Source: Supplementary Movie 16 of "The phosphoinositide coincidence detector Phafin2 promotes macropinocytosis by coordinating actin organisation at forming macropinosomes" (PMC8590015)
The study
The authors use live imaging of cultured human cells, mainly hTERT-RPE1 retinal pigment epithelial cells, to study macropinocytosis, the uptake of extracellular fluid into large vesicles (macropinosomes) that form from membrane ruffles. They test what the lipid-binding PH and FYVE domain protein Phafin2 does in it.

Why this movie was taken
It belongs to the part on Phafin2 and the actin cytoskeleton during macropinosome formation. Green is GFP-tagged Phafin2; red is Lifeact, which labels filamentous actin (the label does not say which Lifeact fusion was used). The cells are most likely RPE1 with no knockout or inhibitor, stimulated with hepatocyte growth factor (HGF) to increase macropinocytosis; this follows from the general methods, not from the movie's caption. Single panel, two-colour overlay, deconvolved fluorescence images, close-up of part of a cell. One frame every 5 s, 56 frames, clock from 0 to 275 s. Scale bar 3 µm.

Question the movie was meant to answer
How are actin and Phafin2 arranged on and around newly formed macropinosomes, and how do their signals and the vesicles' shape and position change, if at all, over time?

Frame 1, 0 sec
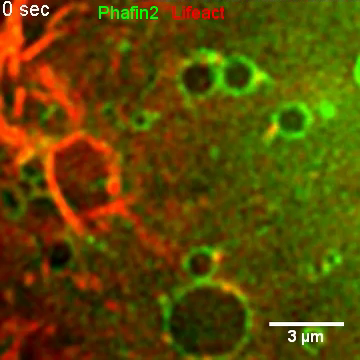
Growth-factor-stimulated RPE1 cells drink by macropinocytosis: actin polymerisation pushes membrane ruffles outward, they fold and close around fluid, and the resulting vesicle must then pass the actin cortex and mature. Lifeact reports filamentous actin. GFP-Phafin2 reports where this protein gathers on membrane; from other work, its FYVE domain binds PI3P, the lipid marking early endosomes, and its PH domain also binds phosphoinositides. The movie asks how the two are arranged as vesicles form and move inward.

At this moment the cell holds compartments in apparently different states. On the side rich in thick actin bundles, probably nearer the ruffling edge, dense actin frames an angular compartment about 3 by 4 µm with little Phafin2 along it. This could be a forming or just-closed macropinosome, or a ruffle fold still open to the medium; one frame cannot tell. Below it, a roughly 1 µm vesicle excludes both cytosolic signals but carries no clear Phafin2 coat.

Farther from these bundles, round vesicles of about 1.4 µm, and one of about 3.5 µm, carry continuous Phafin2 rims. Actin there is confined to small patches at one side or at contacts between vesicles, perhaps sites of tubulation or tethering. These look like sealed, PI3P-positive macropinosomes, though their ages are unknown.

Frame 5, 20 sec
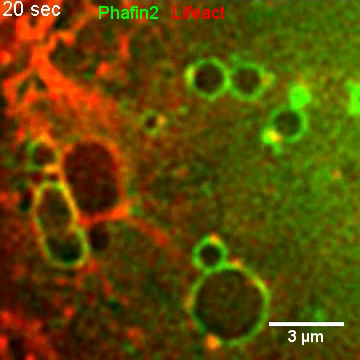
The actin-framed compartment is relaxing: its angular outline rounds and shortens to roughly 2.7 by 3.4 µm, without narrowing, while rim Lifeact falls to about a third as the straight struts along its upper and outer sides thin and blur. Probably the filaments that held its membrane flat are disassembling or losing tension, as expected just after closure, though sealing itself is not visible. Phafin2 remains scarce there, so actin loss begins before a continuous coat forms.

Pressed against its outer, ruffle-facing wall, a second compartment, about 2 by 3.5 µm, comes into view by 15 s with Phafin2 and actin sharing its rim. This is an intermediate arrangement between the actin-framed and Phafin2-coated vesicles. The uncoated vesicle stays in place as this compartment's darker lower end, below a waist, so the two have either fused or overlap. A different small uncoated vesicle appears at 10 s on the other side of the strut.

The coated macropinosomes keep their rims and mobile actin patches. The largest moves about 1 µm with its small neighbour, their continued contact fitting tethering; its outline shrinks slightly, through fluid loss or a changed optical section.

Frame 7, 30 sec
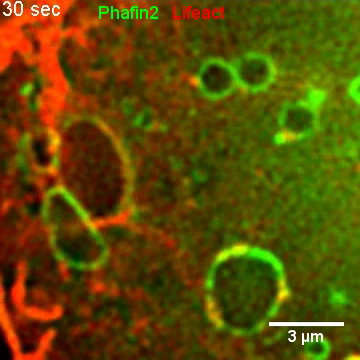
The actin-framed compartment now begins to gain Phafin2. Between it and the ruffle bundle the actin clears, leaving one strut at its base, while a thin rim of mixed Phafin2 and Lifeact appears along its inward side. The outline lengthens to about 3 by 4 µm, as if released from confinement. Phafin2 thus arrives as the surrounding actin thins, consistent with recent sealing; in other work Phafin2 binds macropinosomes twice, first directly after scission and again once they have matured into endosome-like vesicles [PMC8325962].

The second compartment loses most rim actin but keeps Phafin2, becoming a teardrop wedged against its neighbour. Its waist smooths out with the formerly uncoated vesicle inside the same outline, which favours fusion over overlap, although an actin strand still crosses it. The other small uncoated vesicle, beside the strut, shrinks at 25 s and is gone by 30 s, perhaps out of focus.

The largest macropinosome has probably fused with its small partner: by 25 s the partner is gone and the large vesicle bulges toward its former position, then rounds partly by 30 s under a thick cap of Phafin2 and actin. The partner leaving focus remains possible. The upper pair stays unfused despite contact.

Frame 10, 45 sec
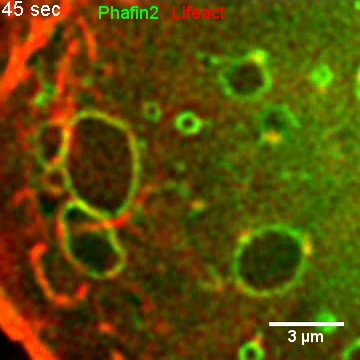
Two Phafin2-coated macropinosomes now fuse: the upper pair, still separate at 30 s, shares one lumen at 35 s, with no dividing rim and actin patches at both ends, and rounds within another 5 s. Two vesicles of about 1.5 µm become one of nearly 2 µm, roughly conserving volume. Two spheres carry more membrane than that one, so the Phafin2-positive tail and actin patch seen by 45 s may mark surplus membrane leaving as a tubule.

The formerly actin-framed compartment acquires a continuous rim of mixed Phafin2 and Lifeact while the adjoining bundle thins. Its ruffle-facing side stays richest in actin, so recruitment and actin clearance proceed unevenly around it. The teardrop bends under its neighbour and regains rim Lifeact as Phafin2 weakens, so its actin loss was not one-way as I implied.

The largest macropinosome's cap resolves into discrete patches as it moves about 1.5 µm inward. One trailing patch stretches out and is left behind, perhaps a pulled tubule or tether.

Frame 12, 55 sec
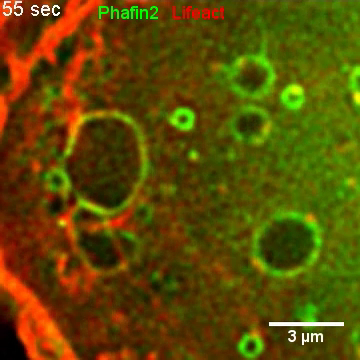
A small vesicle between the large compartment and the ruffle bundle passes from an actin-rich to a Phafin2 rim in about 10 s: Lifeact dominates its 0.8 µm outline at 45 s, both are present at 50 s, and Phafin2 dominates by 55 s. This faster sequence supports Phafin2 arriving as actin clears. The formerly actin-framed macropinosome rounds further, with actin still concentrated at its ruffle-facing corner, where a strand probably still anchors it.

Behind these vesicles the cell's own edge is sweeping inward: a dense Lifeact band with empty medium outside it advances about 0.8 µm in 10 s, so actin flow or edge retraction is already under way. In front of the band an open, Phafin2-free actin arc contracts and breaks into fragments, perhaps a collapsing ruffle or abortive cup; closure out of focus cannot be excluded.

The teardrop loses more Phafin2, and a thin actin-bearing line now separates a side lobe that keeps a Phafin2 patch, through either division or overlap with another vesicle.

The recently fused macropinosome loses its bright actin patch, its tail shortens to a stub, and a new thin Phafin2 process appears elsewhere, suggesting continued tubulation. The largest macropinosome moves inward another 0.9 µm, its actin patches changing position within seconds.

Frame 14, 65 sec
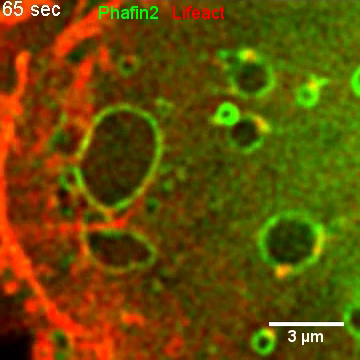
The teardrop macropinosome appears to fuse with its side lobe: the actin-bearing line seen at 55 s opens by 60 s into a notched, shared lumen, which relaxes by 65 s into a smooth lens about 2.8 by 1.6 µm. This argues against the division I suggested, though overlap moving out of focus is still possible. Phafin2 returns along most of the rim, so its earlier loss was not a final step.

The formerly actin-framed macropinosome moves about 0.5 µm inward as its ruffle-facing corner loses its dense Lifeact. Its lower end is drawn to a point at the remaining strut, probably the last anchor.

A small Phafin2-coated vesicle travels about 1.7 µm in 10 s, probably by motor transport, and contacts a larger macropinosome without visible fusion. Elsewhere, a small vesicle's actin patch extends into a short process with Phafin2 at its tip, supporting actin patches as tubulation sites.

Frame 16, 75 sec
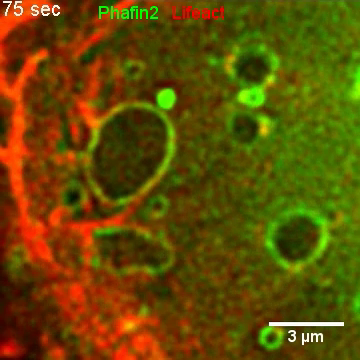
The actin-rich edge keeps moving inward and now carries the newest macropinosomes with it. The ruffle bundle, the large compartment and the lens-shaped one beside it all shift about 0.5 µm, whereas deeper vesicles move less or in other directions, so this step is probably retrograde flow or edge retraction rather than escape of one vesicle. The large macropinosome does lose its pointed lower end by 70 s, but Lifeact thickens again where it meets the bundle, so my "last anchor" was premature.

The lens regains its notch at 70 s without an internal wall, so its smoothing was temporary. By 75 s actin builds along its ruffle-facing end where Phafin2 is weakest, perhaps pushing on slack membrane.

Where a faint small vesicle sat, a brilliant Phafin2 spot appears within 5 s, through rapid recruitment or another vesicle entering focus. The largest macropinosome loses its prominent actin patch while a fragment lies off its rim, possibly detached membrane.

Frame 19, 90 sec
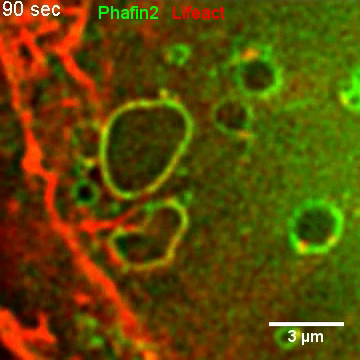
Actin keeps driving the ruffle-side region inward while membrane exchange continues on the vesicles. The loose Lifeact meshwork condenses into one continuous cable that advances about 1 µm, outpacing the large macropinosome's 0.6 µm or so. This fits inward cortical flow with contraction or bundling.

The brilliant Phafin2 spot stays on the large macropinosome's rim, buds unevenly at 80 s, shrinks by 85 s and leaves only a small mixed bump. It probably merged with that rim, though it may have left focus.

The lens-shaped compartment folds around the actin strut, swelling an upper lobe where a small vesicle lay. Fusion with that vesicle is possible, but the lobe is too large to come from it alone. Lifeact also thickens along its ruffle-facing rim, supporting actin-driven deformation.

Thin Phafin2 processes several micrometres long briefly appear among the deeper vesicles at 85 s, strengthening the case for tubulation. The largest macropinosome goes on shrinking, from about 2.2 to 1.9 µm in 15 s and from 3.1 µm at 30 s, while its Phafin2 rim brightens and actin patches return. If its section stayed central, three quarters of its volume has gone. Losing membrane alone cannot do that; in other cells macropinosomes shrink by exporting salt and water, which eases budding [PMC9203271].

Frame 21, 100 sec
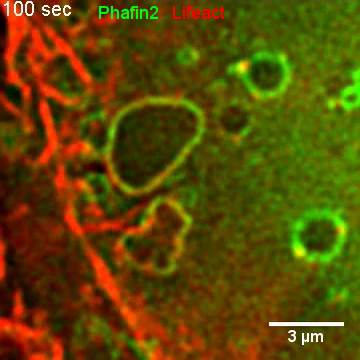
Actin now deforms the lens-shaped macropinosome more strongly. At 95 s its lobes bend around the Lifeact strut, and by 100 s its rim also caves in on the opposite side and a small lobe bulges from its base. A vesicle can crumple like this only if it has surplus membrane for its volume, so it has probably lost fluid and gone slack, though budding or a small vesicle docking could explain the basal lobe. The larger neighbour keeps a smooth, continuous mixed rim while moving about 0.4 µm inward, suggesting a fuller, tenser vesicle.

The actin cable I called continuous breaks into segments by 95 s, so its condensation was brief, yet its remnants keep advancing. A small actin patch beside the large vesicle lengthens into a wedge by 100 s, perhaps through local polymerisation.

On the recently fused macropinosome, a curved Phafin2 process at 95 s becomes a stub with Lifeact at its base, further linking actin patches with tubulation. Its smaller neighbour loses rim Phafin2 and narrows, through maturation or leaving focus.

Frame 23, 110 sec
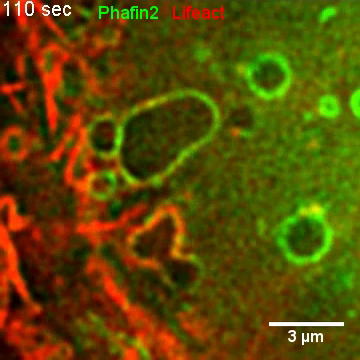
Actin now appears to be squeezing the lens-shaped macropinosome. Its main body shrinks into a small triangle as Lifeact comes to dominate the rim, while the basal lobe swells to about 1.2 µm with only a faint mixed rim and no clear wall across its neck by 110 s. Contraction or polymerisation around the body may be forcing fluid into the weakly actin-coated lobe, so my slack-vesicle explanation is incomplete; fusion or overlap with another vesicle could also give this shape.

The large macropinosome goes the other way: its rim loses Lifeact and becomes mostly Phafin2 as it elongates and moves about 0.5 µm inward. Between it and the breaking actin bundle lie two Phafin2-ringed vesicles of about 1 µm. One closes its partial outline into a complete ring and presses against the large rim without visible fusion; the other, blurred at 100-105 s, sits where a dark vesicle already carried a full ring at 80-95 s, so it is probably not new. Actin still touches their ruffle-facing sides.

A Lifeact ring sharpens around a small Phafin2-containing centre in the ruffle region, perhaps a cup or vesicle cut obliquely. The largest macropinosome drifts about 0.5 µm back outward as its actin gathers into one cap.

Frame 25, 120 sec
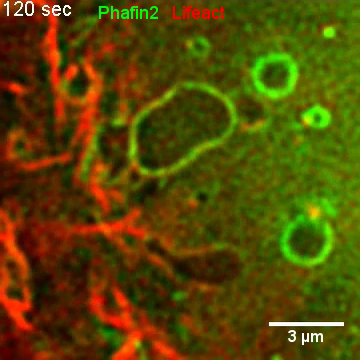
Actin now appears to squeeze the lens-shaped macropinosome inward through a constriction. Its triangular body collapses by 115 s into a narrow neck at the Lifeact strut, while the lobe grows from about 1.2 to 2.6 µm long and advances roughly 1.6 µm. Loss of one region as the other swells supports fluid transfer from body to lobe rather than simple overlap. The advancing end has only faint Phafin2, and Lifeact persists mainly along its upper edge and neck, so this movement does not need a strong continuous Phafin2 coat.

The two small vesicles beside the large macropinosome lose their separate outlines, leaving one angular, incompletely rimmed compartment; fusion or compression could explain this. The large vesicle moves about 0.6 µm inward with its Phafin2-rich rim intact. Nearer the ruffle, two Lifeact struts frame a small compartment that gains a mixed base rim, resembling the large one early on.

Actin-marked buds remain dynamic: one on the recently fused macropinosome appears at 115 s and is gone by 120 s.

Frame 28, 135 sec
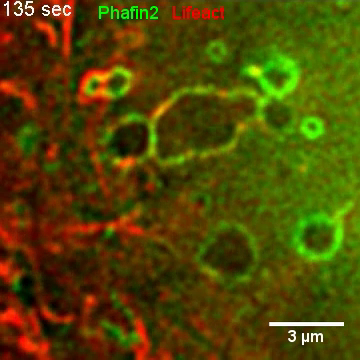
Two young macropinosomes are now leaving the actin-rich zone, apparently by being squeezed through it. The compartment between the two struts closes into a thick ring by 125 s, with Lifeact outside and Phafin2 about 0.1 µm inside it by 130 s, so Phafin2 gathers on the membrane before its actin shell is lost. By 135 s the ring becomes a dumbbell: the inward lobe has shed most actin and shows a Phafin2 rim, while the rear lobe stays actin-wrapped. This fits squeezing through a gap, though division or a second vesicle is possible.

The former lens has lost its neck and rounds to about 2.2 µm, clear of the strut. The Phafin2 rim it carried before being squeezed returns, thin and almost without actin, only as it escapes.

Behind the large macropinosome, the angular compartment rounds as the adjacent bundle breaks up, supporting release from compression. The large vesicle itself turns angular, with actin patches returning and its inward end drawn toward a small vesicle touching it, perhaps through tethering. Deeper, Phafin2 processes extend from both big coated vesicles, one with a bright actin-bearing patch.

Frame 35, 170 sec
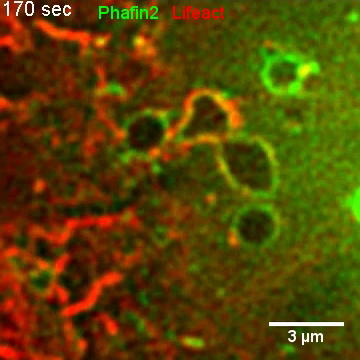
Actin now recoats and deforms the large macropinosome long after its Phafin2 rim formed, so its earlier Lifeact loss was not final. Its inward end grows lobes by 145-150 s, and Lifeact thickens around much of the rim by 165 s, to about three times its level at 130 s. Within the next 5 s the body shrinks to about 2 µm under this actin, while a lobe about 2.5 µm long appears on its inward side with a thinner, mixed rim. As in the former lens, actin constriction has probably forced fluid through a gap. Division, or another vesicle entering focus, remains possible.

The former lens rounds and shrinks to about 1.9 µm, keeping its thin Phafin2 rim and changing actin patches, consistent with membrane and fluid loss. The compartment behind the large vesicle briefly carries a Phafin2 process several micrometres long at 145 s, probably a tubule.

The dumbbell sheds most actin by 145 s, but only a faint outline remains before it disappears, through collapse or leaving focus. Near the ruffle, actin hooks form and break within seconds, and by 170 s struts frame a new small Phafin2-positive compartment.

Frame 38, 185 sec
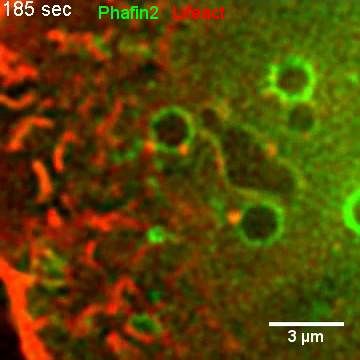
Actin finishes squeezing the large macropinosome from its old body into the inward lobe. The Lifeact-rich body shrinks to about 1.2 µm by 175 s and 0.7 µm by 185 s, as the lobe lengthens to nearly 4 µm. Emptying and filling together favour fluid transfer through a neck over another vesicle entering focus. Lifeact fades as the body empties, and the lobe's thin mixed rim steadily loses Phafin2 as it fills, keeping one actin patch. It presses against the former lens without visible fusion; whether the remnant stays connected is unclear.

The compartment behind follows about 1 µm inward, rounding under a continuous Phafin2 rim with two actin patches. The recently fused macropinosome loses its actin-bearing bud by 175 s, when it is blurred by focus, but several small Phafin2 bumps and a weaker actin patch stud its rim at 180-185 s, so budding probably continues.

A thick Lifeact band bordering dark space returns from 175 s, as at 45-65 s, probably the cell margin retracting again and driving inward flow. Nearby cables fragment, and the small strut-framed compartment becomes an irregular Phafin2-actin cluster. Another elongated Phafin2 compartment rounds into an oval partly cupped by actin.

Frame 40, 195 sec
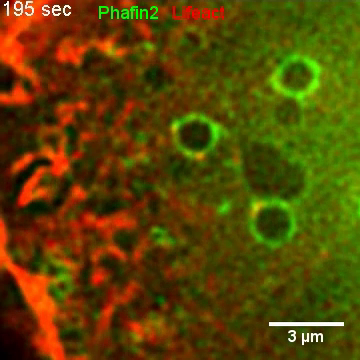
The large macropinosome sheds its coats: within 10 s its rim loses nearly all Lifeact and the last of its Phafin2, as its remnant vanishes and its inward lobe shortens to roughly 2.5-3 µm. Focus does not explain this, because the lumen stays as dark against the cytosol as before and neighbouring rims grow sharper. Actin constriction has probably ended, and the Phafin2 loss fits the end of its first, transient stay on a new macropinosome. The compartment behind it does the reverse: moving about 1 µm inward, it gains a brighter, continuous Phafin2 rim while its two actin patches weaken, as others did on leaving the actin-rich zone. The former lens moves about 0.5 µm as its Phafin2 rim strengthens, and its protruding actin patch flattens onto the rim with Phafin2, perhaps as a bud is pulled back or released.

At the cell margin, the thick Lifeact band advances another 0.9 µm or so. The irregular Phafin2-actin cluster beside it resolves into a ring about 0.8 µm across, probably a new vesicle carrying Phafin2 close to the edge. Nearby, separate actin arcs converge around dark crescents, perhaps forming folds or cups, while the actin-cupped oval loses its outline.

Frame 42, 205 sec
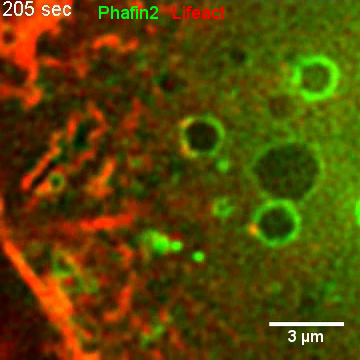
A Phafin2-coated compartment now appears to send out a tubule that breaks up. The small mixed ring seen at 195 s extends a thin Phafin2 process about 1.5 µm long, with a hooked end, by 200 s. Five seconds later the process is gone, and a bright cluster and two separate spots lie near its course. Tubule fission would explain this, although recoil or unrelated vesicles passing by could look similar.

The large macropinosome, still bare at 200 s, rounds to about 2.7 µm and gains a thin, nearly continuous Phafin2 rim without obvious Lifeact by 205 s. Its lumen is equally dark at both times, so this is probably a second recruitment rather than refocusing, matching the reported two phases: one on nascent macropinosomes and one on endosome-like ones [PMC8325962]. The compartment behind it regains broader actin patches on its ruffle-facing side while Phafin2 weakens, so its patch loss was temporary. The former lens's actin patch slides along the rim within 5 s and protrudes again, arguing against bud release.

Near the margin, the actin arcs straighten around a narrowing slit, probably a closing fold. Beside it, a 0.5 µm Phafin2-ringed vesicle emerges with actin at its base.

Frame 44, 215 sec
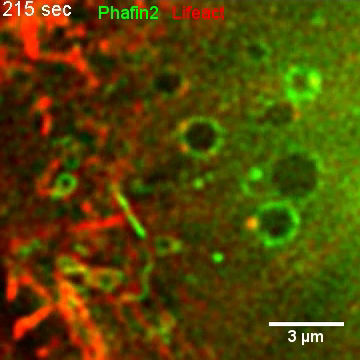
A small Phafin2-coated compartment near the actin-rich zone sends out a tubule that then separates from it. At 210 s a Phafin2 process joins the small ring and runs toward the ruffle side, where its far end merges with Lifeact. By 215 s it is a straight rod about 2.3 µm long, with a gap between it and the now dimmer ring. This is stronger evidence for fission than the 205 s sequence, where no attached process was seen breaking. The actin at the tip could pull or anchor the tubule, though a dip out of focus could mimic the gap. A second, fainter Phafin2 process, over 1 µm long, curves through the actin beside it in both frames, so tubules are not confined to one compartment.

Near the margin, the actin fold breaks down to a short hook, while the Phafin2-ringed vesicle there widens to roughly 0.9 µm. The marginal band splits, and Lifeact spikes appear beyond it, probably new protrusions or retraction fibres.

The large macropinosome's outline shrinks to about 2.3 µm by 215 s, but its blurred rim points to focus as much as fluid loss. The former lens's actin patch protrudes further.

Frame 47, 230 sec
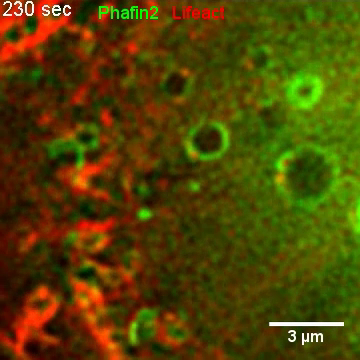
The former lens disappears within 5 s of touching the largest inner vesicle: by 220 s only one compartment, about 2.7 µm, lies there, shifted slightly toward the lens's site. Fusion is possible, but the survivor is no wider than the large macropinosome already was at 205-210 s, and its Phafin2 rim is hardly brighter although the lens carried a much denser coat. The lens leaving focus is therefore equally likely. Its protruding actin patch also disappears, while new Lifeact patches gather on the large rim where a small Phafin2-bearing vesicle makes contact.

The Phafin2 rod shortens and thickens to about 1.3 µm by 220 s, then becomes a 0.5 µm spot by 225 s that persists. A detached tubule collapsing into a compact vesicle would do this, strengthening the case for fission, although a rod turned end-on could look similar.

Near the margin, two Lifeact struts draw together and join by 230 s around a small lumen with little Phafin2, probably a new cup or fold. The compartment behind moves about 0.3 µm inward, its rim Phafin2-dominated with actin reduced to one side.

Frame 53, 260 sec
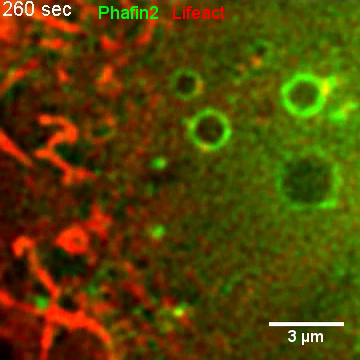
Actin near the margin reorganises into a new ruffle network, while one small compartment there gains Phafin2 briefly. The joined Lifeact struts collapse into one rod by 240 s. Separate rods then lengthen and connect from 250 s into a branched, hooked network, probably ruffle folds cut in cross-section. Beside it, an actin patch becomes a thick 1.2 µm ring with a tiny, Phafin2-poor centre by 260 s, perhaps a cup or closing vesicle.

Deeper in this zone, an actin-framed lumen acquires a Phafin2 rim by 240 s as its Lifeact thins, but loses its clear outline by 255-260 s, so this coat was short-lived or left focus. A 1 µm vesicle farther inward gains a thin Phafin2 rim and keeps one actin patch.

The brightest macropinosome shows an actin-Phafin2 bud at 240-245 s that weakens by 255 s and strengthens again by 260 s a little farther round the rim, through one sliding patch or repeated tubulation. The largest blurs at 240 s and reappears, mainly through focus. Lifeact gathers on the small Phafin2 spot left by the rod at 245 s and spreads over about 1 µm at 250 s as the spot fades. A similar spot lies about 0.5 µm away at 260 s, so the same vesicle may have passed through an actin burst.

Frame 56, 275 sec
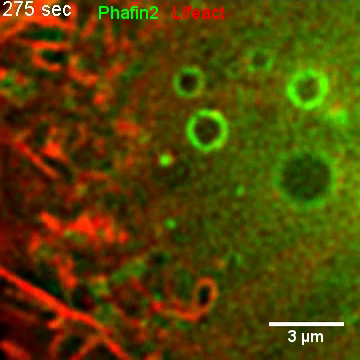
Phafin2 rims strengthen on the smaller inner macropinosomes while actin on them becomes sparse and transient, and actin keeps remodelling the ruffle zone. The roughly 1 µm vesicle's Lifeact patch fades and its Phafin2 rim becomes continuous. Its larger neighbour, now about 1.4 µm, loses its basal patch by 265 s but carries a small one on the opposite side at 275 s, so actin still visits it. The brightest macropinosome keeps its actin-Phafin2 bud until 270 s and is smooth by 275 s, fitting another round of membrane shedding, though fission is not resolved. The largest rounds up; an actin patch visits its rim at 265-270 s and goes, while its Phafin2 stays thin.

Near the margin, the thick ring I called a possible closing vesicle opens into branched folds by 265 s, so it was more likely a transient ruffle fold. The adjacent hook curls into a loop at 270 s and breaks up by 275 s. Meanwhile the marginal band straightens, probably under tension. A tailed Lifeact loop around a dark, Phafin2-poor lumen appears farther inward at 275 s, perhaps a new cup or just-closed macropinosome; its fate lies beyond the movie.

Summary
Ruffling RPE1 cells trap fluid in macropinosomes, which must then pass a dense actin zone before maturing deeper in the cell. At 0 s actin framed a large compartment carrying little Phafin2. As the struts cleared it gained Phafin2 from 30 s, with a nearly continuous mixed rim by 45–65 s. A small neighbour went from an actin-rich to a Phafin2-rich rim in about 10 s (45–55 s). The cell edge and its actin swept inward and kept deforming these vesicles: the lens-shaped one apparently squeezed through a gap at 110–135 s, and the large one was recoated with actin and did the same at 165–185 s. The large one then lost both coats by 195–200 s and regained a thin Phafin2 rim at 205 s. Deeper macropinosomes shrank (the largest early one from 3.1 to 1.9 µm between 30 and 90 s) while actin patches, buds and thin processes came and went. Two fused at 30–35 s. By 275 s the inner macropinosomes were round with only sparse rim actin, while ruffle folds kept forming near the margin.

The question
The movie answers it largely. Near ruffles, actin frames compartments with little Phafin2 (0 s); intermediate vesicles share both signals (65, 120 s); deeper ones carry Phafin2 rims with local actin patches or none (195, 275 s). The order is mostly actin frame first, then Phafin2 as actin thins, but it is neither strict nor one-way: Phafin2 lined one vesicle inside its actin shell at 130 s, and actin recoated the large one at 165 s. Phafin2 also came twice on the large vesicle, with a bare interval while its lumen stayed dark; this fits the two phases reported on nascent and on endosome-like macropinosomes [PMC8325962]. Vesicles move inward, deform, then round up and shrink. Closure was never resolved, focus shifts affect single frames, and without perturbation the movie cannot show that Phafin2 causes actin removal.

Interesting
Fluid seems to pass through narrow actin gaps: one lobe empties as another fills (110–135, 165–185 s). Cortical contraction may push macropinosomes inward. I am fairly confident of the squeezing, less of the motor behind it. Volumetric imaging with fluid-phase dextran would test continuity of the lumen; acute myosin II or Arp2/3 inhibition would test what drives it.

Actin patches recur at the bases or tips of Phafin2-positive buds and processes, and one process apparently detached at 215 s. In other work on these cells, recycling tubules leave actin-rich subdomains of Phafin2-positive macropinosomes with the motor adaptor JIP4, retromer and dynamin-2 [PMC8325962]. The association is fairly secure, fission less so. Faster volumetric imaging with JIP4 or dynamin-2, plus their depletion, would test it.

Phafin2 rims brighten as vesicles shrink: the one trailing the large vesicle went from about 1.9 to 1.4 µm (135–275 s) as its rim signal roughly doubled, while the largest stayed faint at 275 s. Lipid and protein may be concentrated on less membrane, or PI3P may still be accumulating on the vesicle recoated last; confidence is low to moderate. Imaging a PI3P probe with Phafin2 through whole vesicles of known closure time would separate these.

